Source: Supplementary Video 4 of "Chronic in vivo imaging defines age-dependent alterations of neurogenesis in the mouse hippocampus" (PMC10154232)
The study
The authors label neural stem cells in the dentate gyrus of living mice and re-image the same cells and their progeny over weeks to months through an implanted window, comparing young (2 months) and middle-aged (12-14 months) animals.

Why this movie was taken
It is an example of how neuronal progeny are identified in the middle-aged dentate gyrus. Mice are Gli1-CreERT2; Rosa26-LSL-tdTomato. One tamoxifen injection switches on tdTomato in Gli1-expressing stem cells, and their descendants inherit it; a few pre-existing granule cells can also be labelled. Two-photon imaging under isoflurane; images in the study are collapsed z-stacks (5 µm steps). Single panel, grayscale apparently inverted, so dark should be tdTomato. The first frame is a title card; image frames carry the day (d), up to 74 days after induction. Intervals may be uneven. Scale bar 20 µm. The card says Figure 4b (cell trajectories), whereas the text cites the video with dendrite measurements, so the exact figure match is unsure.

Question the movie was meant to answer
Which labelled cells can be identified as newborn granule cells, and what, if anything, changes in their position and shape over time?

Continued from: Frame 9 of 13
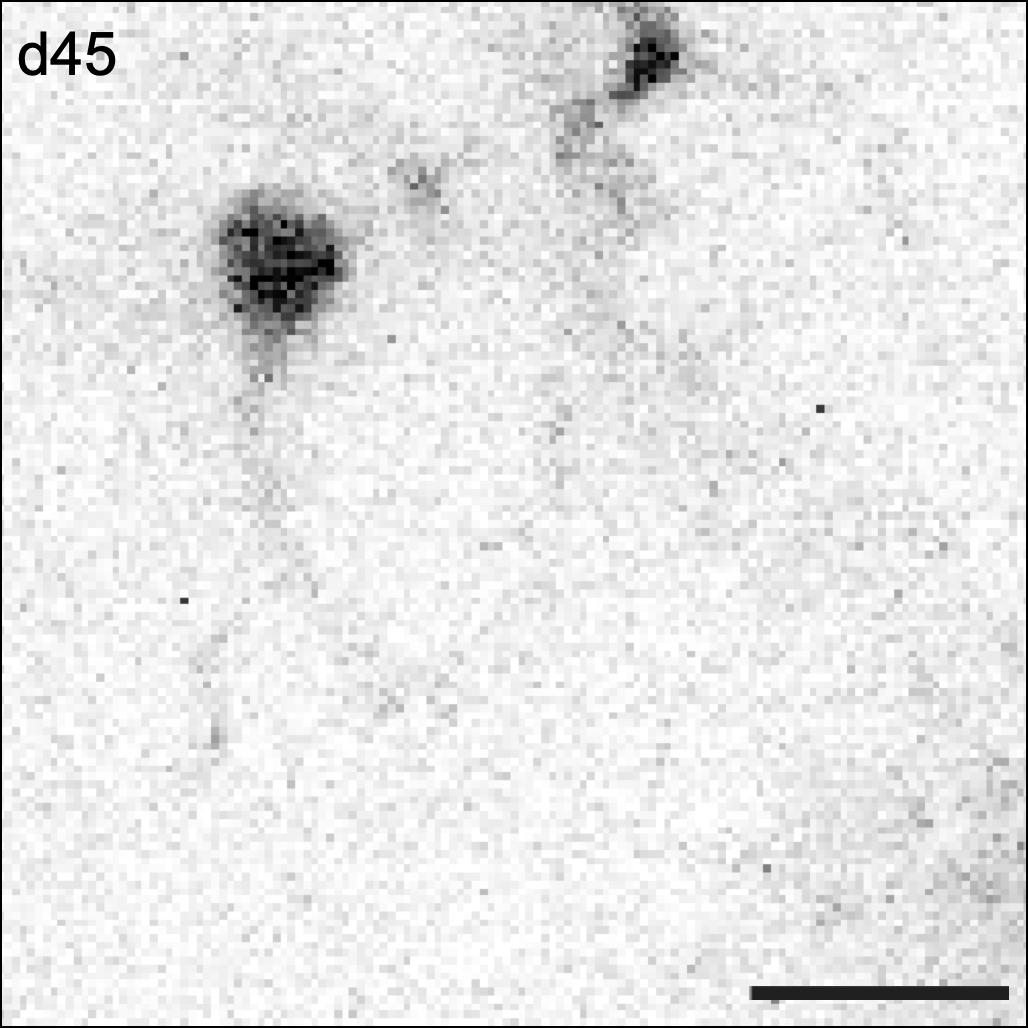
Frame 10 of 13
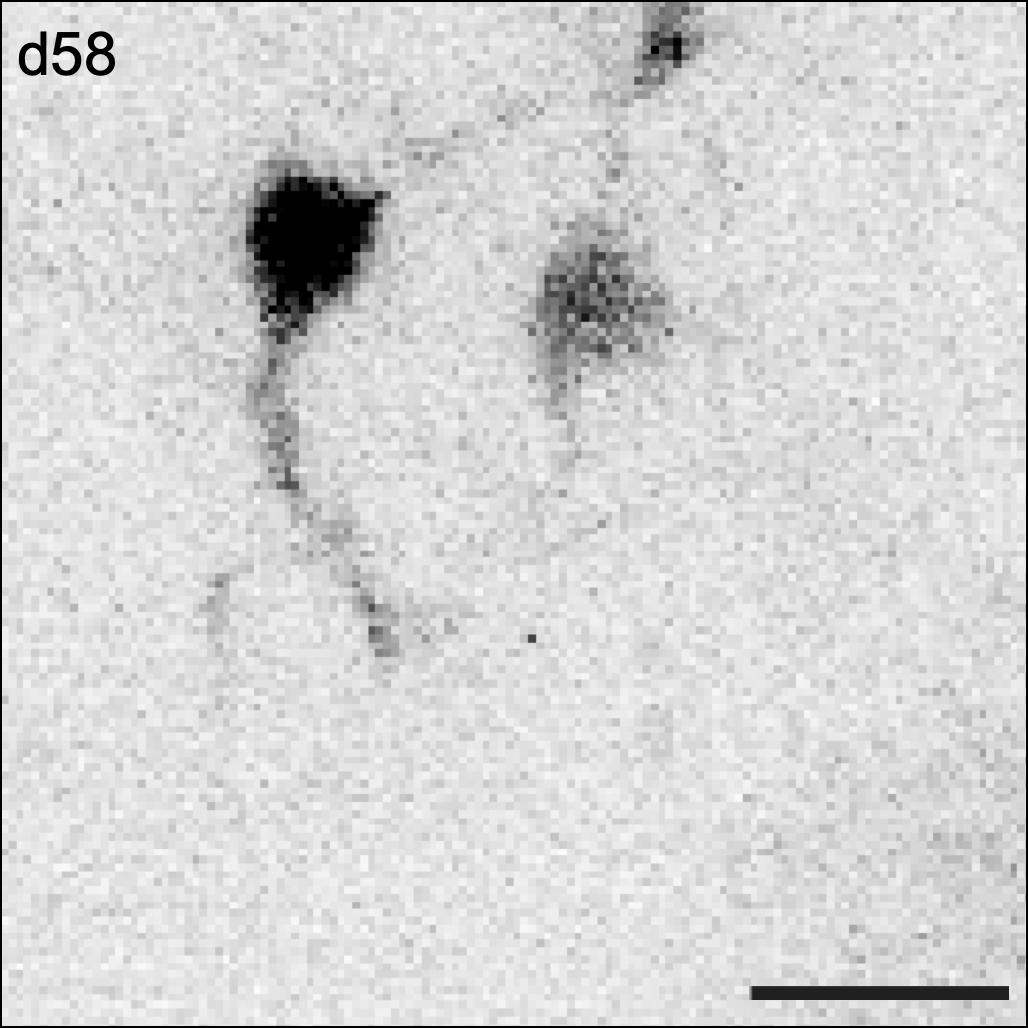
The candidate now looks like a maturing granule cell with an established primary dendrite. Its soma stays near 10 µm across, while a thick, continuous process can be followed about 33 µm from the soma centre, compared with 25 µm on day 45, with a possible side branch near its end. Dendrite growth over these 13 days is likely, but stronger tdTomato filling could also reveal length already present.

A second soma, also about 10 µm across, has appeared some 23 µm from the candidate, where day 45 showed only faint strands. It tapers into a short process running roughly parallel to the candidate's, as expected if both point toward the molecular layer. It is probably a younger neuron, born or moved in during the gap. However, its faint process overlaps an earlier strand, so a cell previously too dim or out of depth remains possible, and its parent is unknown.

The candidate and original neighbour remain about 32 µm apart, so long-range migration is not evident.

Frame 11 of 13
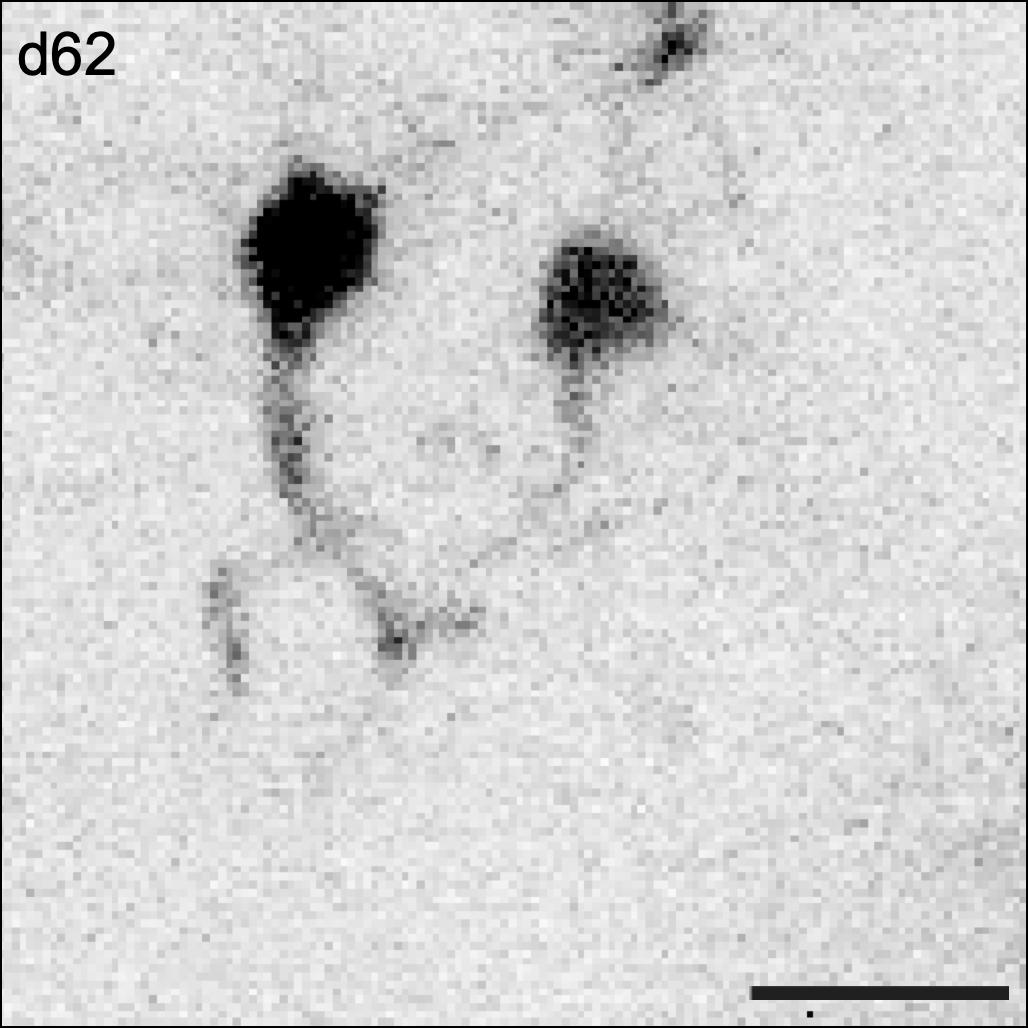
The candidate now shows the branching expected of a maturing granule cell dendrite. Its main process has not measurably lengthened since day 58, at about 32 µm from the soma centre, but the suspected side branch near its end is now distinct for roughly 6 µm. A separate segment about 9 µm long is also clearer and may join the main dendrite through a faint bridge. Traces of both were present on day 58, so better filling or sampling could explain much of this, and no new branching event is certain.

The second cell persists, making it a real soma and a stronger candidate neuron. Its tdTomato is denser and its process can be traced about 17 µm, with faint continuations running on toward the end of the first cell's dendrite. The original neighbour shows no comparable gain, so reporter accumulation during maturation is plausible, though a local depth change remains possible. The first candidate cannot serve as a comparison, because most of its soma is already saturated on both days. The two somata stay about 23 µm apart, showing no relative migration.

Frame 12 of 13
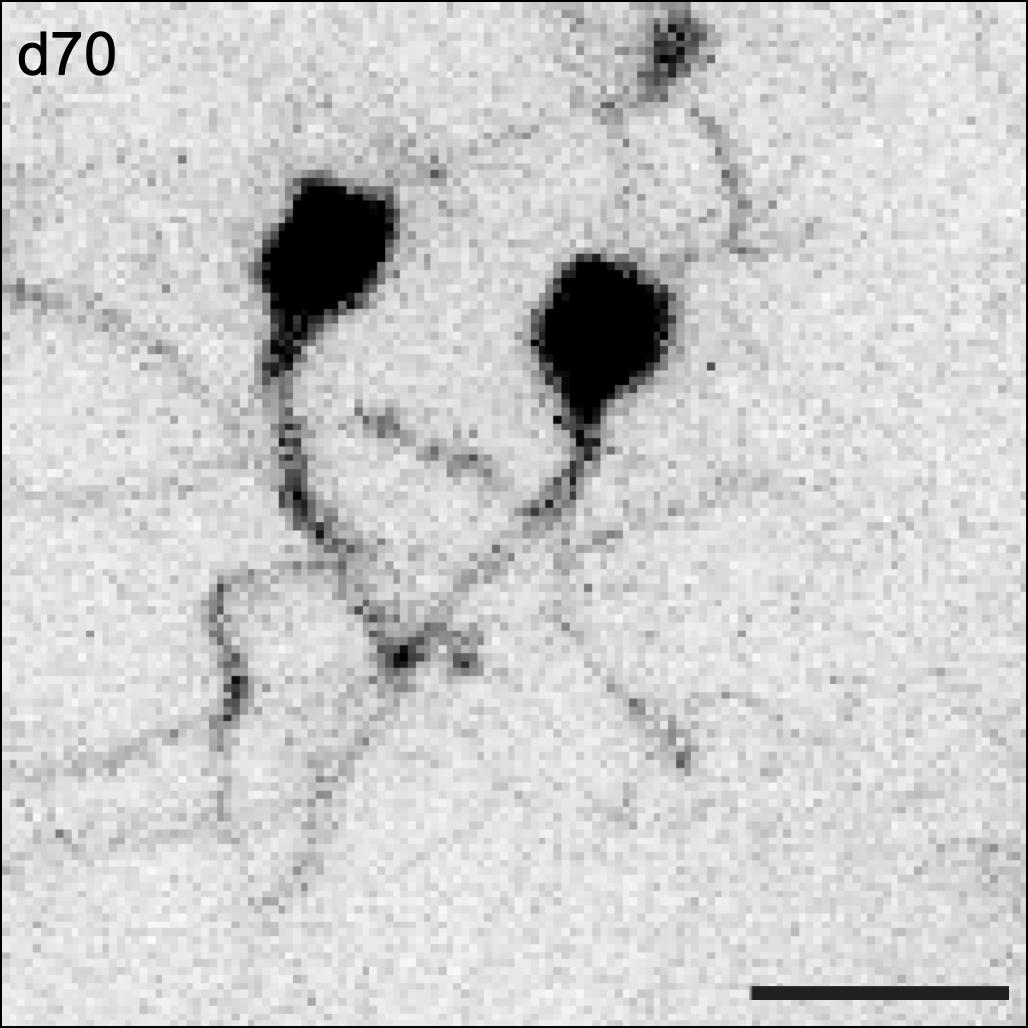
The two candidates now both look like maturing granule cells with similarly directed dendrites. The second cell's soma is densely tdTomato-filled and tapers into a thick primary process. That process is traceable for about 30 µm, versus 17 µm on day 62, along a path whose fragments were already visible. Reporter accumulation and thickening of the process are therefore likelier than 13 µm of new growth.

The first candidate's bridge is now continuous, so the separate segment is very probably its branch. The second cell's dendrite meets the first cell's in projection at the old apparent end of the latter, and a thin process continues roughly 20 µm beyond. It lies nearly in line with the second cell's dendrite, bending by about 20°, but would require a turn of about 60° from the first cell's. It may well be the second cell's distal dendrite, and the "side branch" there is equally hard to assign.

Other fine neurites also become visible, including a long curved process that reaches the first cell's dendrite from outside this view. The authors' companion movie of the same field shows it leaving another labelled cell nearby, so not every neurite here belongs to these two candidates. The original neighbour's processes are clearer too, so better sampling contributes, although eight days allows real growth. The somata remain about 23 µm apart: shape changes while relative position holds.

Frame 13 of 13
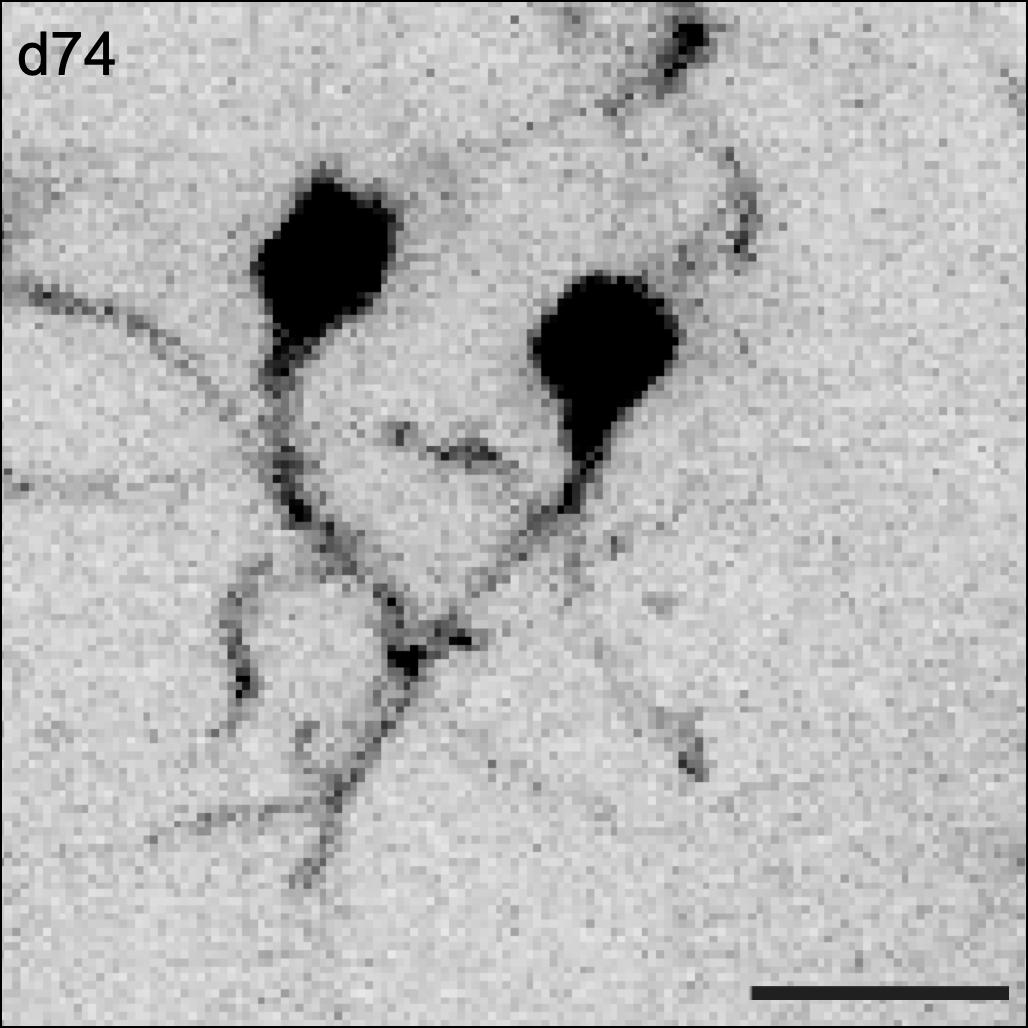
Both candidates persist to day 74 as granule cell-like neurons with stable positions and established dendrites. Their somata remain about 23 µm apart, with no division or loss. The process beyond the meeting point of their dendrites is clearer and appears to fork, but it still reaches only about 19 to 20 µm past that point. Both arms left traces on day 70, so better filling or sampling is likelier than rapid growth. It again runs more nearly in line with the second cell's dendrite than with the first's, so the fork cannot safely be credited to the first cell. The bridge to the first cell's other branch remains as traceable as on day 70, while the finest extensions beyond that branch have faded. Newborn granule cells do retract branches in slice cultures (PMC5335612), but four days and one flattened view cannot separate retraction from lost visibility.

The second cell's proximal dendrite is more strongly filled with tdTomato, which fits thickening or reporter accumulation. The curved neurite from outside the view persists and is stronger as well, so clearer signal is not confined to the two candidates.

Overall, the first cell's progression from a dim patch to a neuron with a branched dendrite, and the second's later appearance, make both probable newborn granule cells. Their births and parents are not shown in this movie, and no axon identifies them independently.

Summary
In the middle-aged dentate gyrus, quiescent Gli1-lineage stem cells occasionally activate, and a few of their descendants survive as granule neurons (known from other work). Induced tdTomato marks this lineage permanently, so the movie mostly follows maturation. At days 32–35 one candidate is a dim, small soma about 33 µm from a brighter labelled neighbour, with weak signal already below it. By day 45 it is clearly polarised, with one tapering process traceable for about 25 µm. By day 58 its soma is densely filled and a thick primary dendrite can be followed for about 33 µm. A second soma, not recognisable on day 45, lies about 23 µm away. It fills with tdTomato between days 58 and 74, and its process becomes thick. By day 70 the two dendrites point the same way and meet in projection. The first has a probable branch, while the forked process beyond the meeting point aligns better with the second cell. Both cells persist to day 74. Relative positions barely change, and no division or death is seen. Strengthening reporter signal and varying imaging depth exaggerate apparent dendrite growth. The overview and close-up scale bars disagree by about 20%, so absolute lengths, given here by the close-up bar, are less secure than comparisons.

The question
The movie answers this partly. Two cells are probable newborn granule cells: the first progresses from a dim soma to a neuron with a branched dendrite (frames 5, 8, 9, 10 and 13), and the second becomes recognisable only on day 58 and then matures (frames 10–13). Within this movie the second has the stronger claim to late appearance, because the first was already present at day 32. The authors' companion Video 3 shows the same field more often and changes the balance. It marks the first cell's track from day 29, beside another labelled cell about 60 µm away by that movie's bar, to its day 32 position. I could not distinguish a separate soma at the intermediate marks, so this origin rests on the authors' tracking. The second cell carries no track there; a faint rounded patch is visible at its site by day 56, and it strengthens abruptly from day 57 to 58 along with other cells, so its sudden appearance is partly a change in imaging. Neither birth is shown in the present movie, so late filling of a directly labelled cell is not excluded. Shape clearly changes, from faint somata to polarised cells with primary dendrites and branches. Position does not change measurably after day 32 for the first cell, and the two somata stay about 23 µm apart from day 58 to 74; any earlier migration falls outside this movie. Movement in depth cannot be judged in flattened stacks.

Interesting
The two cells become recognisable weeks apart. One local niche may therefore keep producing neurons for weeks, or sisters may mature at different rates. In Video 3 the authors start several tracks between days 26 and 54, most near one labelled cell, which favours continued production. Slow maturation would also fit, since dendrite development is protracted in middle-aged mice (PMC7604596). Confidence is moderate for the staggered appearance and low for its cause. Denser imaging from day 0, with a dated EdU pulse, would separate these.

Both somata become much more strongly tdTomato-filled while the neighbour does not. In Video 3 the first cell goes from less than half the neighbour's signal around day 41 to more than its signal from day 45 onward. The rise therefore lasts, although its abrupt start suggests that sampling depth contributes. Reporter output may rise as neurons mature, making detection lag behind birth. Confidence is moderate: the first soma is mostly saturated from day 58 and both are from day 70, so later gains cannot be compared. Calibrated full-depth stacks, followed by DCX, NeuN and calbindin staining, would test it.

The second soma appears close to where the neighbour's descending, forked process was traced on day 33. Video 3 shows that arbour in place before day 32, so the strands there more probably belonged to the neighbour. A glial or stem-cell process may support the immature neuron. Confidence is low, because projection creates false contacts. Two-colour labelling of the two cells, with GFAP staining and electron microscopy of the same site, would resolve it.

